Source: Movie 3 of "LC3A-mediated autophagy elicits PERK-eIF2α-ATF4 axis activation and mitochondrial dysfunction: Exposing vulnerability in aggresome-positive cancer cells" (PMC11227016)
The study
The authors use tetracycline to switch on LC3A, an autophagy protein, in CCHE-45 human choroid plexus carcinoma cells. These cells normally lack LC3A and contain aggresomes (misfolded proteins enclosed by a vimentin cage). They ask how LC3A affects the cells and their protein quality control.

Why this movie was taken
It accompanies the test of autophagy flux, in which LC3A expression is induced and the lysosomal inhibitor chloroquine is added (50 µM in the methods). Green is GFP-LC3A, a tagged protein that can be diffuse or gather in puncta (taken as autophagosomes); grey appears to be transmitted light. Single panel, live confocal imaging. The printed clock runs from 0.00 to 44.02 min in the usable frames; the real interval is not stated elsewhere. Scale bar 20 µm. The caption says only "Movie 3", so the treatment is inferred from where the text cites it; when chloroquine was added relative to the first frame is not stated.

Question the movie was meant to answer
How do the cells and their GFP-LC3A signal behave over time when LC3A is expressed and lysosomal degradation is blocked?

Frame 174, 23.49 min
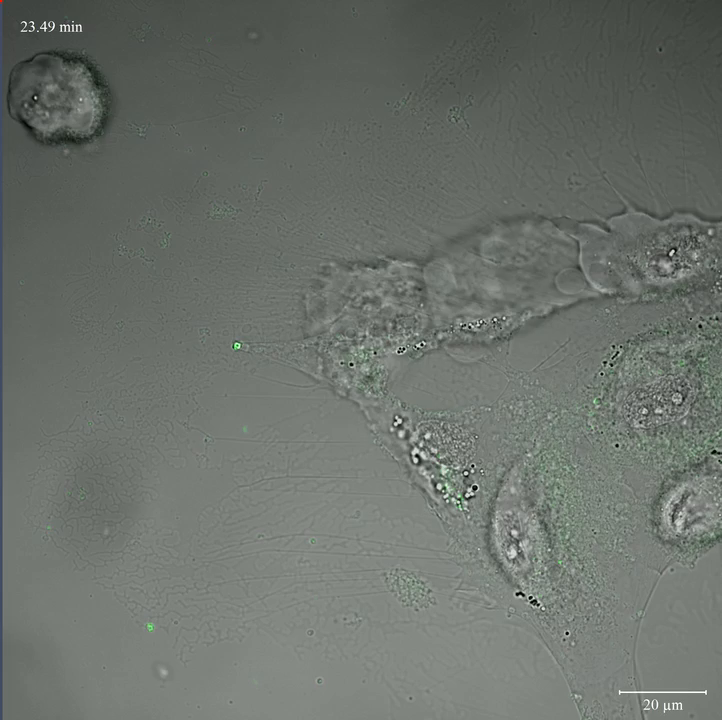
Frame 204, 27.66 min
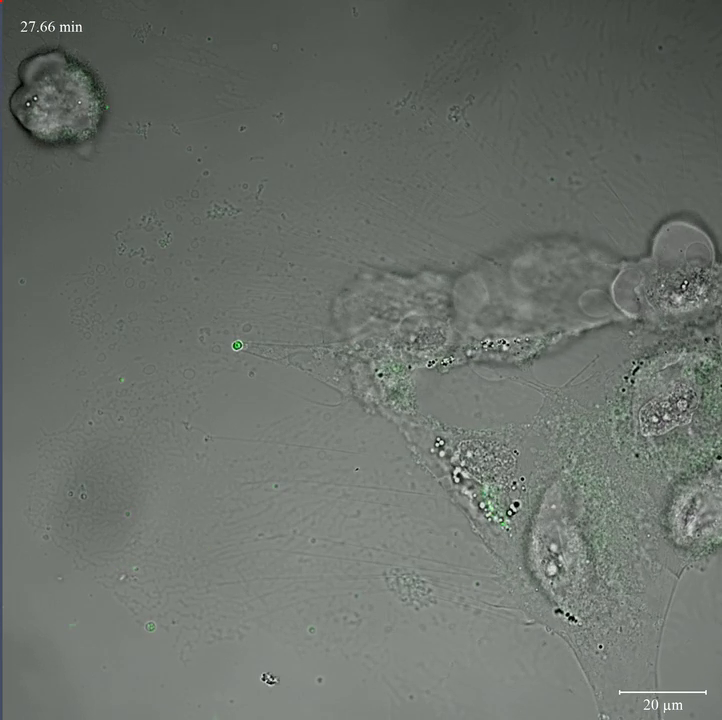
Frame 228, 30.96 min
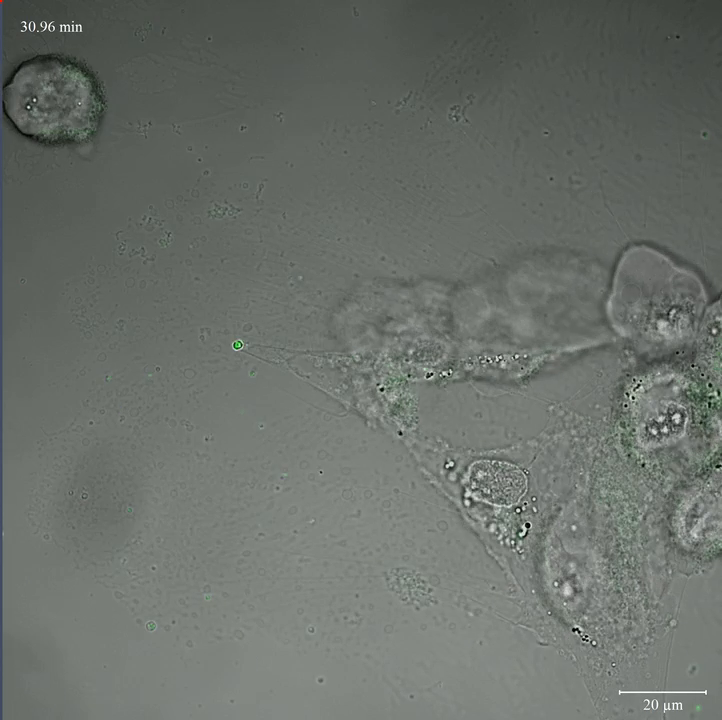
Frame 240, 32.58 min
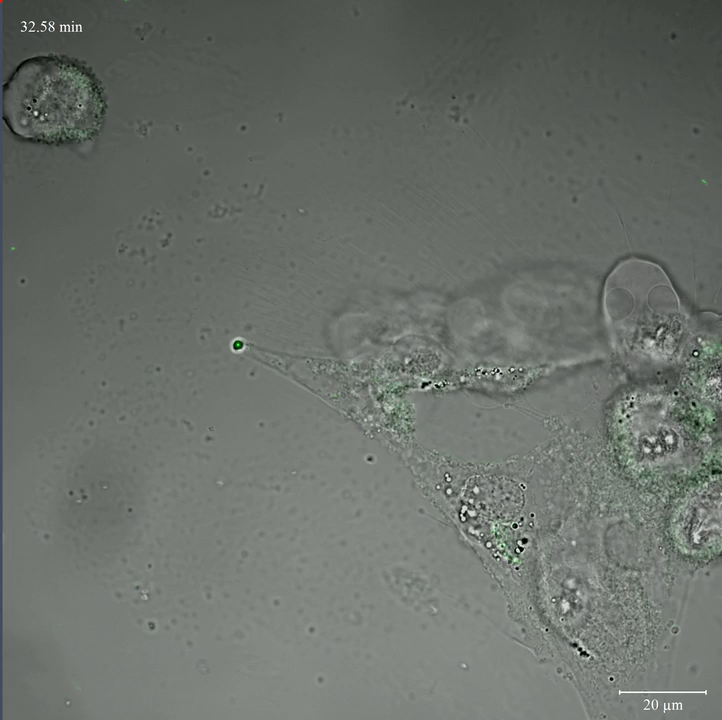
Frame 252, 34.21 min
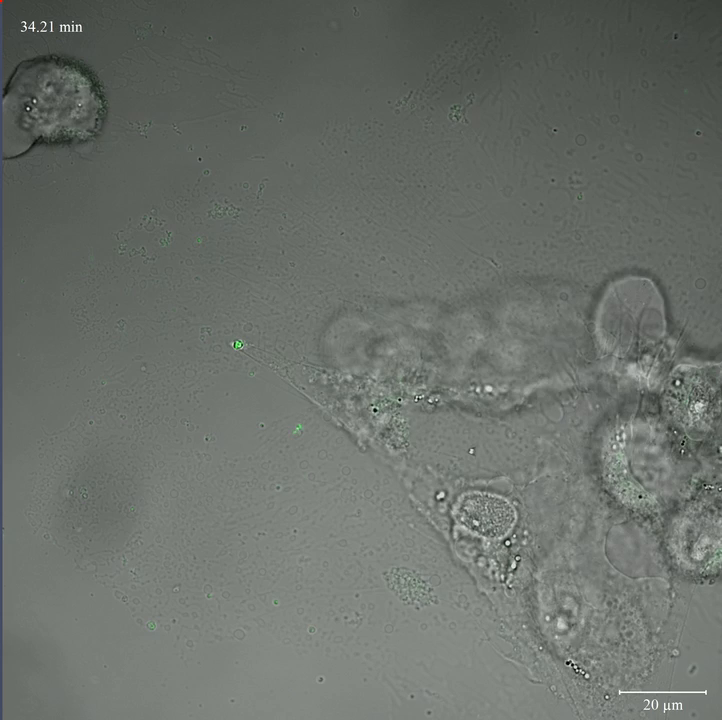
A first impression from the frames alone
The clear blebs contain no visible GFP-LC3A, although soluble LC3A should flow into them. Seen: the corner cell's bleb (about 21 min) and the upper dome (about 25-40 min) look empty in the GFP channel. At the same times, granular cytoplasm in rounded neighbours still shows LC3A. Established: blebs fill with cytosol, and a small soluble GFP fusion normally enters them. Inference: either most of the apparently diffuse LC3A is bound to small membranes or a cytoskeletal mesh, or the bleb membrane is leaky and has lost its soluble protein. The first would change how diffuse signal is read in the flux assay. The second would mean membrane injury. Bleaching and a focal plane that cuts thin bleb volume are the main ordinary explanations.

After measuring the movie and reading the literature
Empty-looking blebs do not show where LC3A went
Bubbles on two dying cells show no visible green LC3A, but one of these cells had already lost most visible green before its bubble formed, and the processed video cannot tell absent protein from protein too faint to display.

First, what could not be tested: whether LC3A is bound, leaked or merely faint. That needs raw GFP, a soluble marker, a membrane-impermeant dye or FRAP, and the movie has none.

Blebs fill with cytosol, so a small soluble GFP fusion should enter them. The first reader saw blebs without GFP-LC3A. That is right for 2 of 2 cells measured. The upper dome shows no pixel above medium in seven images, six of them with clearly green neighbours. The corner bleb is dark in both clean images.

The step from dark to excluded fails. The green is a display overlay in which medium has one constant value and colour is stored in coarse steps. The dome's parent cell carried visible green over about 40% of its box in the first eleven minutes, but 2% or less at 22-23 min, shortly before the dome became clear at about 25 min; in that better-focused image 9% returned, perhaps a neighbour's edge. A dark bleb on a cell with little readable green is expected. Nuclei of both blebbing cells were at background from the start, so their soluble pool was probably never readable. 

Several measurements go against a pure detection limit. The corner cell was still green when its bleb appeared: rim 8.1, cytoplasm next to the bleb 2.1, bleb -0.9. The difference beside the bleb is only about one or two colour steps, and vanished in the next measured image. Bleaching alone fails, because neighbours kept roughly half their bright signal while the dome cell fell to zero. Focus causes large reversible swings, but the dome stayed dark when neighbours recovered. Nuclei in 4 of 7 boxes were visible. The dome cell's extra loss could be rounding out of the plane or leakage.

Binding is compatible with two LC3A bands and with pull-down of the aggresome cage. It is weakened by published FRAP in other cells, where EGFP-LC3 is slow but largely mobile (PMC2843706), and by Movie 2, where nuclear signal about equals cytoplasmic. Leakage is compatible with death seen only for GFP-LC3A plus chloroquine, but loss of the granular label also needs another cause. 

The two other movies contain no blebs. The source text and Figs 1-3 do not report bleb contents; Figs S1-S4 were unavailable. 

Seen: dark blebs in two cells. Inferred: a detection limit is the likeliest account, about 65%. Untested: binding and leakage. Low interest.

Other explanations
1. Leaky membrane with lost soluble protein (about 17%). For: the dome cell loses green more than its neighbours do, before doming; the paper reports death under this treatment (Fig. 1E). Against or missing: no dye; no visible loss of a nuclear pool, as none was visible in this cell; the granular signal was lost too, which leakage of soluble protein alone does not explain. 
2. Diffuse LC3A bound to small membranes or a mesh, so it cannot enter blebs (about 10%). For: corner cell, green body with dark bleb; two LC3A bands in CCHE-45; GFP-LC3A pulls down vimentin and cytokeratin-8. Against: EGFP-LC3 in COS-7 is slow but nearly as mobile a fraction as EGFP (HeLa mobile fraction 0.77); Movie 2 nucleus about equals the cytoplasmic mean (16.6 against 18.7, background 1). 
3. Thin bleb volume or defocus alone, or organelle-free bleb lumen simply lacking the granular label while soluble LC3A is normally low (about 8%): the domes are sharply outlined in several images, so pure defocus is unlikely.

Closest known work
PMC2843706 (opened at passages), nearest: soluble EGFP-LC3 is slower than a monomer, largely mobile, and enriched in nuclei. Same: asks whether diffuse LC3 is bound. Differs: LC3, not specifically LC3A, COS-7 and HeLa, FRAP, no blebs or chloroquine death. What is left as new is only the unmeasured content of blebs in 2 cells. 
PMC11227016 (source, opened): GFP-LC3A puncta, nuclear signal and death with chloroquine; no bleb contents. 
PMC10657445, PMC10987646 (not opened; abstracts): membrane permeabilisation or rupture in regulated necrosis; leads for rival 1 only. 
PMC13083957, PMC7817837 (not opened; abstracts): bleb cytoplasm can differ from the body; not LC3. 
Searches for LC3 in blebs found no direct report; title/abstract search only.

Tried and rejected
Bleaching as sole cause: rejected, neighbours keep about half their p95 while the dome cell reaches zero. Focus as sole cause: rejected by frames 242-248. 'The parent cell was already dark' as a general account: narrowed to 1 of 2 cells, since the corner cell was green. Dome below medium as exclusion: rejected, one chroma step. Nucleus as a general soluble reference: limited, 4 of 7 boxes positive. Movie 1 nuclear green rises 1 to 80: qualitative only, possible blue overlap and display effects.

